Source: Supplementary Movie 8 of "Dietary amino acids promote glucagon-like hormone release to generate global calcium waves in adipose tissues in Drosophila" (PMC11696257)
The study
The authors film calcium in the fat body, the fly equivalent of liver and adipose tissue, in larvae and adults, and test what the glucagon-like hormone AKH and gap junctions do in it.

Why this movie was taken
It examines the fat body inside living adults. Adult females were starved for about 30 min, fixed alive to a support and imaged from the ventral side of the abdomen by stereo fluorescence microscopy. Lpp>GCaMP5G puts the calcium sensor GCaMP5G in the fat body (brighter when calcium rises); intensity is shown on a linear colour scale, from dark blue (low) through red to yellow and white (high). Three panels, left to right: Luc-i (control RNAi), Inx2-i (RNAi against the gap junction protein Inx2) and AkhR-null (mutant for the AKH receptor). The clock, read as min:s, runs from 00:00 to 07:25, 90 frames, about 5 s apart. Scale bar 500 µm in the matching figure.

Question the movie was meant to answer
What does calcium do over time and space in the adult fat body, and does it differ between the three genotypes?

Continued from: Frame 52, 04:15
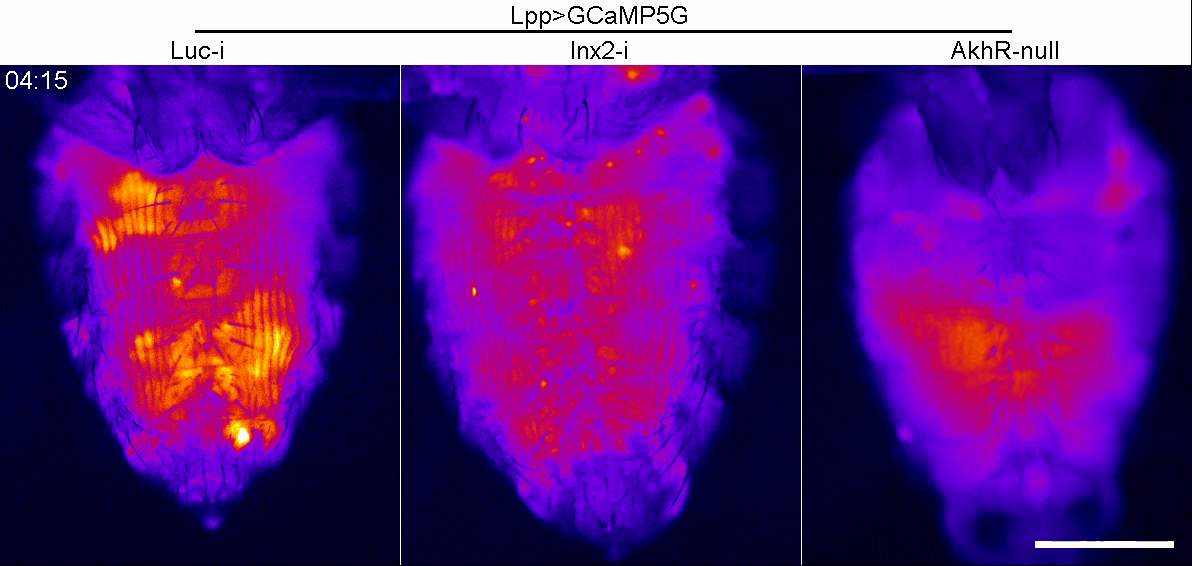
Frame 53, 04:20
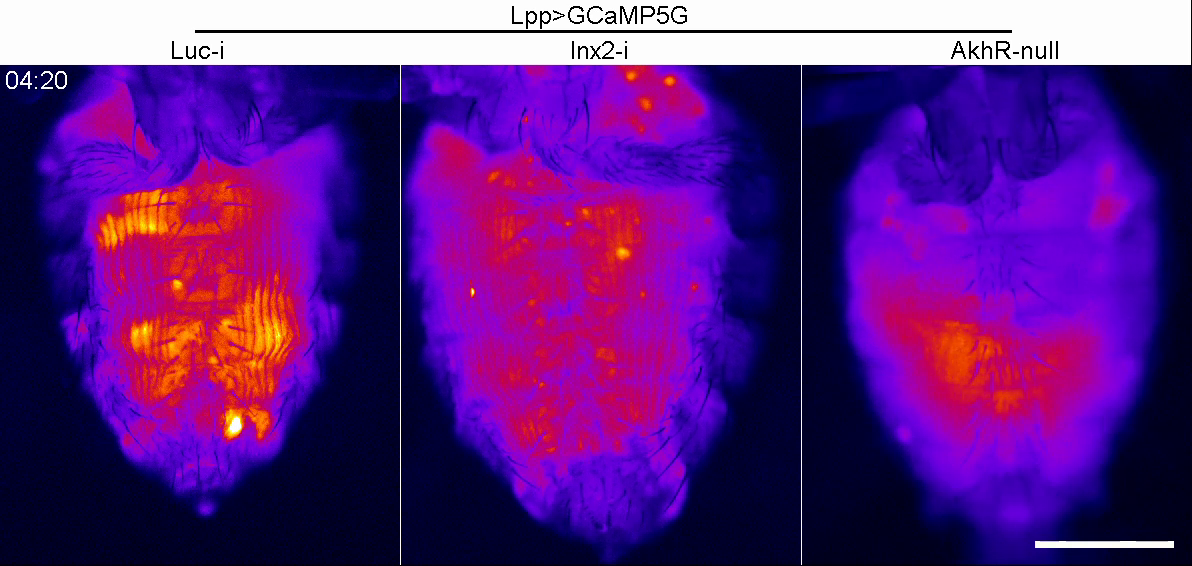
All three flies move their legs over these 5 s, so most of the new detail reflects mechanics and not signalling. The control abdomen also shortens and its tip draws forward. Even so, the anterior adipocytes appear to continue their outward relay: the lateral focus brightens and joins the inner patch in a nearly continuous band, while the inner part does not regain saturation. Posteriorly, the moderate signal across the midline weakens as the flanking cells stay high, probably partial calcium clearance, though folding could produce some of it. The focus near the tip stays saturated and moves with the tissue.

With Inx2 reduced, the leg now covers the anterior row and exposes spots in front of the abdomen, so neither is a calcium change. The bright cell beside the midline stays on and confined, again without recruiting neighbours.

The AkhR mutant's glow shifts and deforms with the body but gains no new focus, supporting a steady background; its anterior lateral spots persist, with one more probably uncovered by the leg.

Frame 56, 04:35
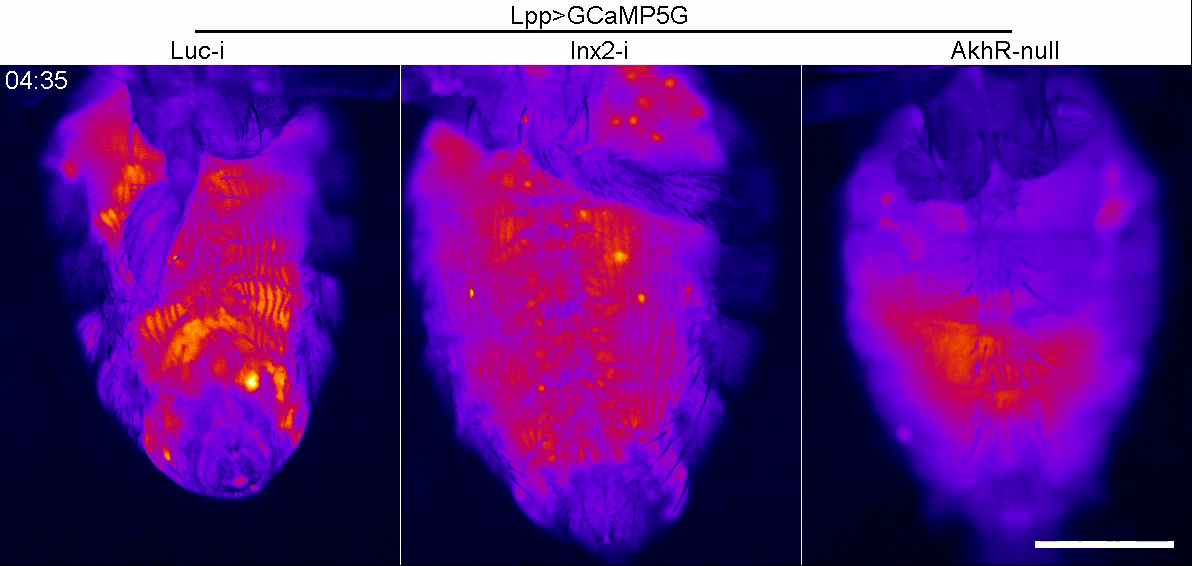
Control adipocytes on the weaker posterior side shift activity inward just before the fly curls its abdomen. By 04:25 the lateral patch dims while tissue nearer the midline brightens, and the dimming continues to 04:30. This fits calcium clearance in the first cells as coupled neighbours rise, though slight re-extension may contribute. The bridge across the midline also returns at 04:25, so its weakening at 04:20 was probably mostly folding, not clearance. By 04:30 a leg covers the anterior band, which says nothing about calcium there, and the 04:35 ventral curl compresses the posterior territory into an arc. The lateral foci near the tip probably come into view with that curl; the neighbouring bright focus persists throughout.

With Inx2 reduced, a faint cell-sized spot beside the midline brightens by 04:30, and another strengthens on the flank, far from the leg. Both stay confined through 04:35 while the abdomen barely moves: local initiation without visible recruitment.

The AkhR mutant's broad glow stays unchanged, but the foremost anterior flank spot starts to brighten again with its legs still. The same cell or small group is probably beginning a second slow rise.

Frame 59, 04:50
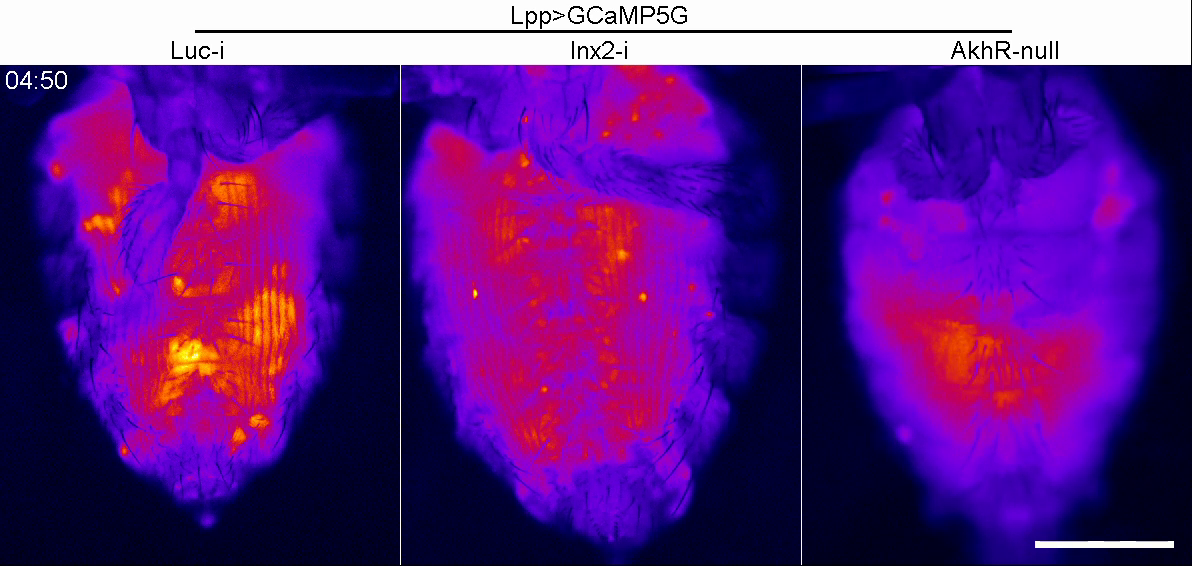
Control adipocytes on the weaker posterior side complete the inward handover that began before the curl. The abdomen re-extends by 04:40 and then stays nearly still, so later changes are more likely to be calcium. The lateral patch keeps fading while cells at the midline climb to near saturation by 04:50, as expected if coupled neighbours fire while the first cells clear calcium. The stronger side holds its broad lateral patch. Of the two foci near the tip, the inner one dims steadily, so it is a long transient now ending. The other lateral tip foci largely disappear on uncurling, confirming they were exposed by it. A patch at the front of the abdomen brightens gradually; the spot beside the leg was probably uncovered.

With Inx2 reduced, the bright cell beside the midline dims. The tissue just anterior brightens modestly and diffusely, so weak residual coupling is possible, though nearby leg shifts could contribute.

The AkhR mutant's glow is unchanged. Its foremost anterior flank spot goes on brightening smoothly while legs and abdomen hold still, which supports a second calcium rise in the same place, again without recruiting its surroundings.

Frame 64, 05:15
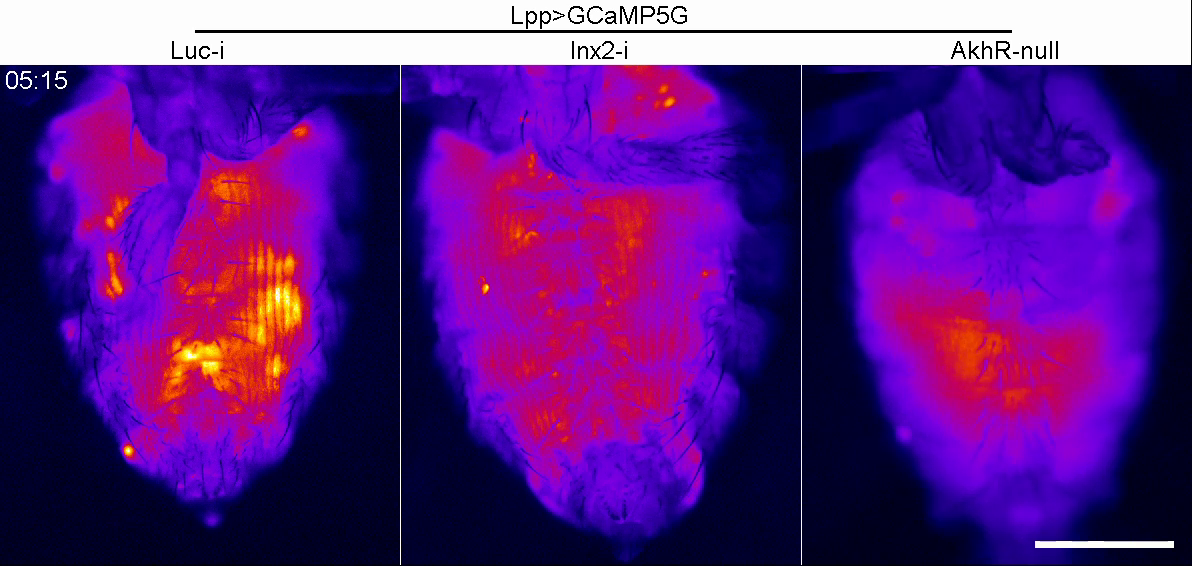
Control adipocytes run several relays while their abdomen stays nearly still, so these changes are probably calcium. On the leg-covered side, a small focus about 250 µm tailward of the anterior lateral patch, faint at 04:50, brightens by 05:00 and lengthens headward into a streak by 05:10. The anterior patch dims only from about 05:05, so it need not have triggered the focus; the headward growth fits IP3 or calcium passing through gap junctions back toward it. On the stronger posterior side, the long-active lateral patch climbs again to saturation along its outer part and extends tailward, while the midline focus shrinks. Both foci near the tip on that side fade out by about 05:05, completing their clearance. Small foci also switch on at the opposite tip margin and at the front corner of the abdomen, with no visible link to the main territories.

With Inx2 reduced, one cell-sized lateral spot starts dimming before the 05:05 contraction and is almost gone by 05:10 without passing activity on. The nearby diffuse anterior brightening also subsides. The sharp spot on the opposite side persists.

The AkhR mutant's broad glow only shifts with leg and body movement. Its foremost anterior flank spot peaks around 05:05 and then dims, completing a second rise about 3 min after the first, though movement overlaps the peak.

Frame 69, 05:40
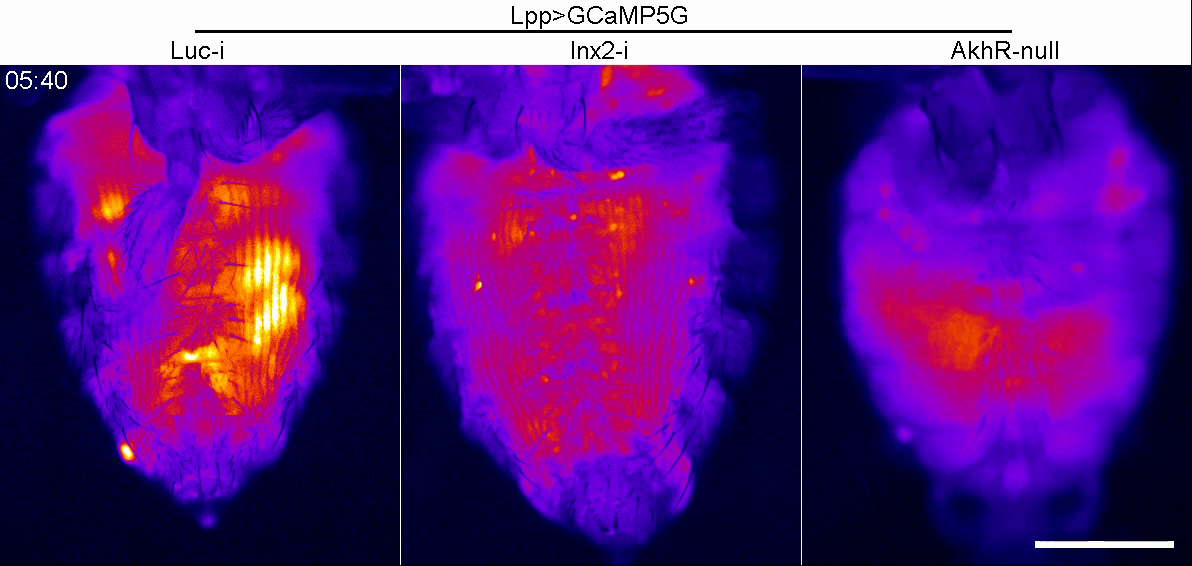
Control adipocytes on the stronger side build the largest sustained calcium rise in some time. The long-active lateral patch saturates step by step from 05:20 and spreads forward along the flank, while its tailward end dims and the midline focus loses some intensity. The abdomen barely moves, so this is probably calcium, with release outpacing clearance as coupled neighbours join. On the leg-covered side, the brightest part of the streak moves headward by about 05:25 and its tail end then fades, while the anterior patch rebrightens from 05:25 to 05:40. Activity here therefore seems to run toward the head, at roughly 4–5 µm/s within the streak; the tissue between streak and patch stays dim, so separate firing is also possible. Cells of that patch, or close neighbours, can fire again within tens of seconds. The focus at the opposite tip margin strengthens but stays compact; the one at the front corner fades.

With Inx2 reduced, leg movement at 05:25 uncovers the anterior row. Small spots near the midline sharpen by 05:35 as the abdomen narrows, so new firing is uncertain; none spreads.

The AkhR mutant moves its legs and abdominal tip at 05:40, reshaping the glow. A faint spot appears then on the mid-flank, well behind the legs, where nothing was visible before; one frame with movement cannot show whether it is firing. The anterior flank spot continues to fade.

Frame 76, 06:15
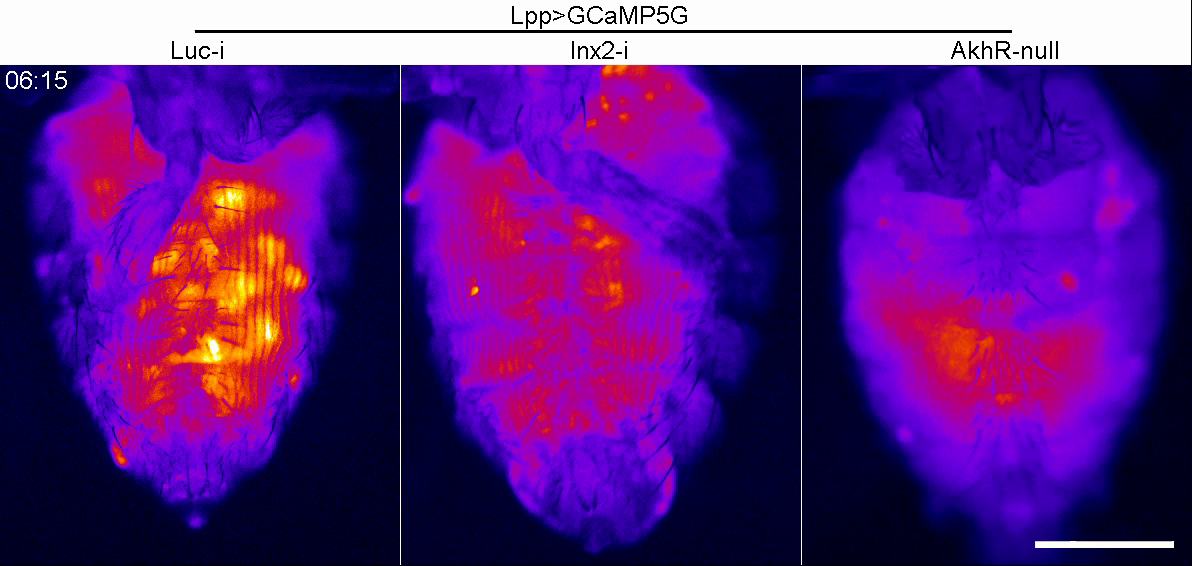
Control adipocytes now spread activity outward from the large lateral territory as its core recovers. The patch stays saturated until about 05:50, then dims and breaks up from 06:00. Tissue toward the midline fills in, the posterior midline focus rebrightens by 06:05, and the patch at the front of the abdomen nears saturation by 06:15. A compact spot also rises at the outer flank. The abdomen barely moves, so calcium clearance behind a gap-junction relay is likely, although a shared hormone drive could help the separate front patch rise. On the leg-covered side, the anterior patch fades steadily, as does the focus at the tip margin.

With Inx2 reduced, a spot beside the midline brightens at 05:45 and lengthens over 20–30 s into a patch about 100 µm long. This suggests limited residual coupling, though leg-driven shifts could contribute. Other small spots fade locally.

The AkhR mutant's broad glow stays steady, but the mid-flank spot that appeared at 05:40 doubles in contrast by 05:50 and stays high to about 06:00. It is roughly 50 µm across, no leg ever covered it, and the body is still after 05:45. This is most simply a calcium rise in one cell or a small group without AkhR, and it does not spread.

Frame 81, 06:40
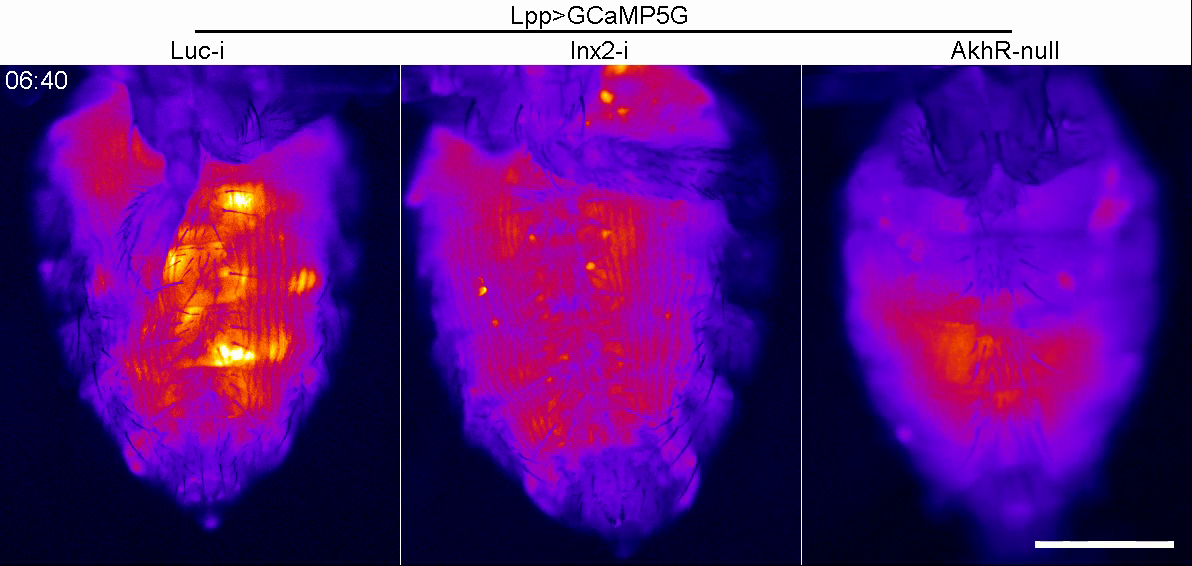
Control adipocytes shift activity from the flank back toward the midline. The large lateral territory, the core of the last rise, fades stepwise from 06:20 to moderate signal while the abdomen barely moves, so those cells are probably clearing calcium. Over the same seconds the front patch saturates, the posterior midline focus broadens into a saturated patch, and tissue beside the leg brightens. Gap-junction relay fits the inward growth at the posterior focus, but the distant front patch may be responding separately to AKH. The compact flank spot also strengthens without spreading.

With Inx2 reduced, the elongated patch beside the midline dims by 06:30. Cell-sized spots then switch on: one near the midline by 06:35, and others near the midline and on both flanks by 06:40. Some are far from the moving leg, so firing is likely. Their close timing suggests a shared drive reaching poorly coupled cells.

The AkhR mutant's broad glow is steady. Its mid-flank spot declines smoothly by about a quarter, before and after the small movement at 06:30, so calcium is probably being cleared there much more slowly than it rose.

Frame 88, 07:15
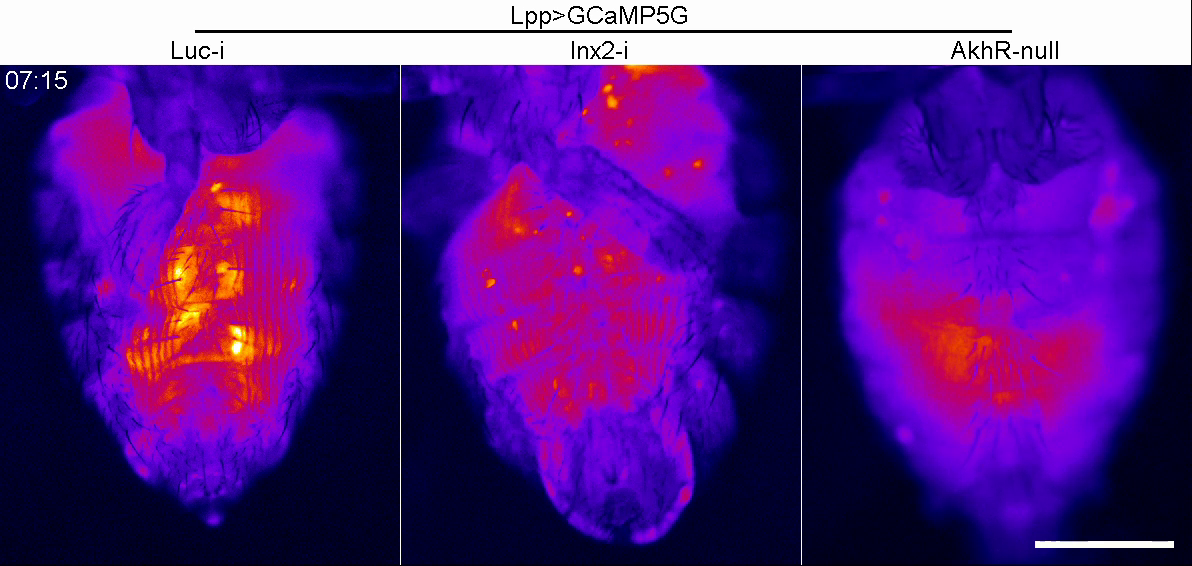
Control adipocytes on the leg-covered side light up while the groups that fired last recover. The abdomen barely moves, so this is probably calcium. The saturated posterior focus shrinks to a compact core by 06:50, and the front patch and flank spot fade over the following 20–25 s. Tissue beside the leg reaches saturation in a small core, and an oblique strip just behind it brightens. The posterolateral patch on that side brightens first at its outer end, at about 06:55, and fills in toward the midline by 07:15, while the arc joining it to the posterior focus gains nothing. A wave crossing the midline from that focus is therefore not supported; relay along the leg-covered side or an independent start fits better.

With Inx2 reduced, more cell-sized spots light up by 07:05–07:10, several far from the leg, supporting a shared drive. Most stay confined, but a patch roughly 100 µm across brightens beside the midline, so residual coupling may persist. Body bending at 07:15 makes the final dimming unreliable.

The AkhR mutant's broad glow holds. Its mid-flank spot fades almost to baseline with little body movement, completing a slow AkhR-independent transient of about a minute and a half. The foremost anterior flank spot brightens once more from about 06:55 while the legs are still. Activity without AkhR is sparse and confined to single sites, not absent.

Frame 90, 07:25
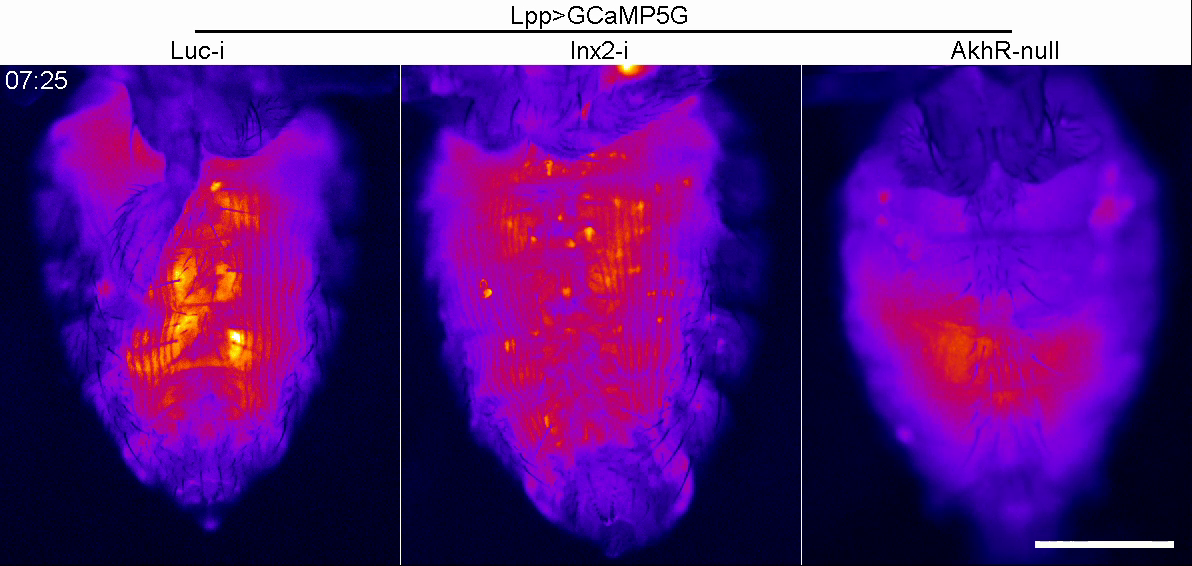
Control adipocytes end the movie with activity on the leg-covered side persisting as other groups clear. The posterolateral patch there fills in slightly toward the midline at moderate calcium, without reaching saturation, and adjoins the oblique strip behind the leg. The posterior midline focus and the patch beside the leg lose their brightest cores. The abdomen barely moves, so this probably reflects calcium in cells at different stages of rise and recovery, plausibly with local gap-junction relay between the strip and the patch.

With Inx2 reduced, the fly straightens and extends its abdomen and the leg withdraws, exposing many cell-sized signals. Spots seen before the bend return in the same arrangement, so the dimming at 07:15 was largely mechanical; the newly visible anterior ones cannot be called new firing. A striped patch beside the midline, roughly 200 µm long, brightens at 07:20 and persists, but uncovering and residual coupling are both possible. The sharp lateral spot still persists, so it is probably not a transient.

In the AkhR mutant the foremost anterior flank spot is still brightening as the broad glow holds, its third rise at the same site, 2.5–3 min apart. Overall, the three flies suggest that AKH signalling supports most activity, that Inx2 gathers it into shared territories, and that a few cells can still cycle slowly without AkhR.

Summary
The fat body's adipocytes store fuel and, in fasting flies, receive AKH. Other work shows that AkhR raises their calcium, probably through IP3. In the control, calcium moved between groups of cells while earlier groups recovered: separate patches at 00:00, midline foci at 01:55, then linked posterior territories from 02:10. Strongly active tissue reached about 0.1 mm² around 03:20 and nearly that again at 05:50, against about 0.02 mm² or less in quiet intervals. The second build-up, on one flank, faded by 06:40 as midline foci brightened; patches on the leg-covered side followed. Rising edges with fading cores suggest relay of IP3 or calcium through gap junctions, followed by clearance. With Inx2 reduced, about 30–40 cell-sized sites were active in the first 35 s and about 10 from 02:30, each typically for half a minute, largely without forming continuous territories. The AkhR mutant kept a broad, nearly steady glow, probably resting sensor signal or autofluorescence, but three cell-sized spots rose and fell slowly. Body and leg movements limit reading of individual changes, especially in front of the abdomen.

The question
Partly. In space and time, control calcium forms multicellular territories that grow, shift and fade over tens of seconds (01:55, 04:15, 05:15, 07:25). With Inx2 reduced, activity persists but is mostly confined to small, scattered spots (00:00, 01:55, 07:25). This resembles wing discs, where loss of Inx2 leaves cells flickering but stops intercellular waves [PMC4980486]. Without AkhR no territory or wave appears, and activity shrinks to isolated, slow spots (01:55, 05:50, 07:25). The contrast is clear in these three flies and suggests that AKH signalling supports most activity, while Inx2 gathers it into shared territories. The movie shows one fly per genotype and measures neither hormone nor junctional transfer. Movement and overlying cuticle also hide some wave paths.

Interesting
First, the AkhR mutant is not silent. One anterior flank site brightened three times (peaks near 02:00 and 05:05, still rising at 07:25), a neighbour rose by 00:55, and a 50 µm mid-flank spot rose within 10 s of 05:40 and faded by 07:15. Other hormones could drive such cells: the corazonin receptor is present in adult abdominal fat body [PMC5133436]. Confidence is moderate that these are calcium, low that they are fat cells. Testing: coexpress a calcium-insensitive fluorophore, image sensor-free mutants, and remove other receptors.

Second, many separated Inx2-reduced sites were active together in the first 35 s, and a smaller group switched on between 06:35 and 07:10. A pulse of circulating AKH, or a response to handling at the start, could drive poorly coupled cells together. Confidence is low to moderate, because body bending overlaps the end. Testing: measure event synchrony across many flies, with AKH-producing cells silenced or activated.

Third, control handover has no fixed direction. Activity moved tailward at 02:10–02:55, but on the leg-covered side a streak grew headward at roughly 4–5 µm/s (05:00–05:25) before the anterior patch refired. This suggests regenerative relay with short recovery. Confidence is moderate for the handover, low for the speed, because separate responses could mimic spread. Testing: track single cells at higher resolution, then uncage IP3 in one cell with and without Inx2.

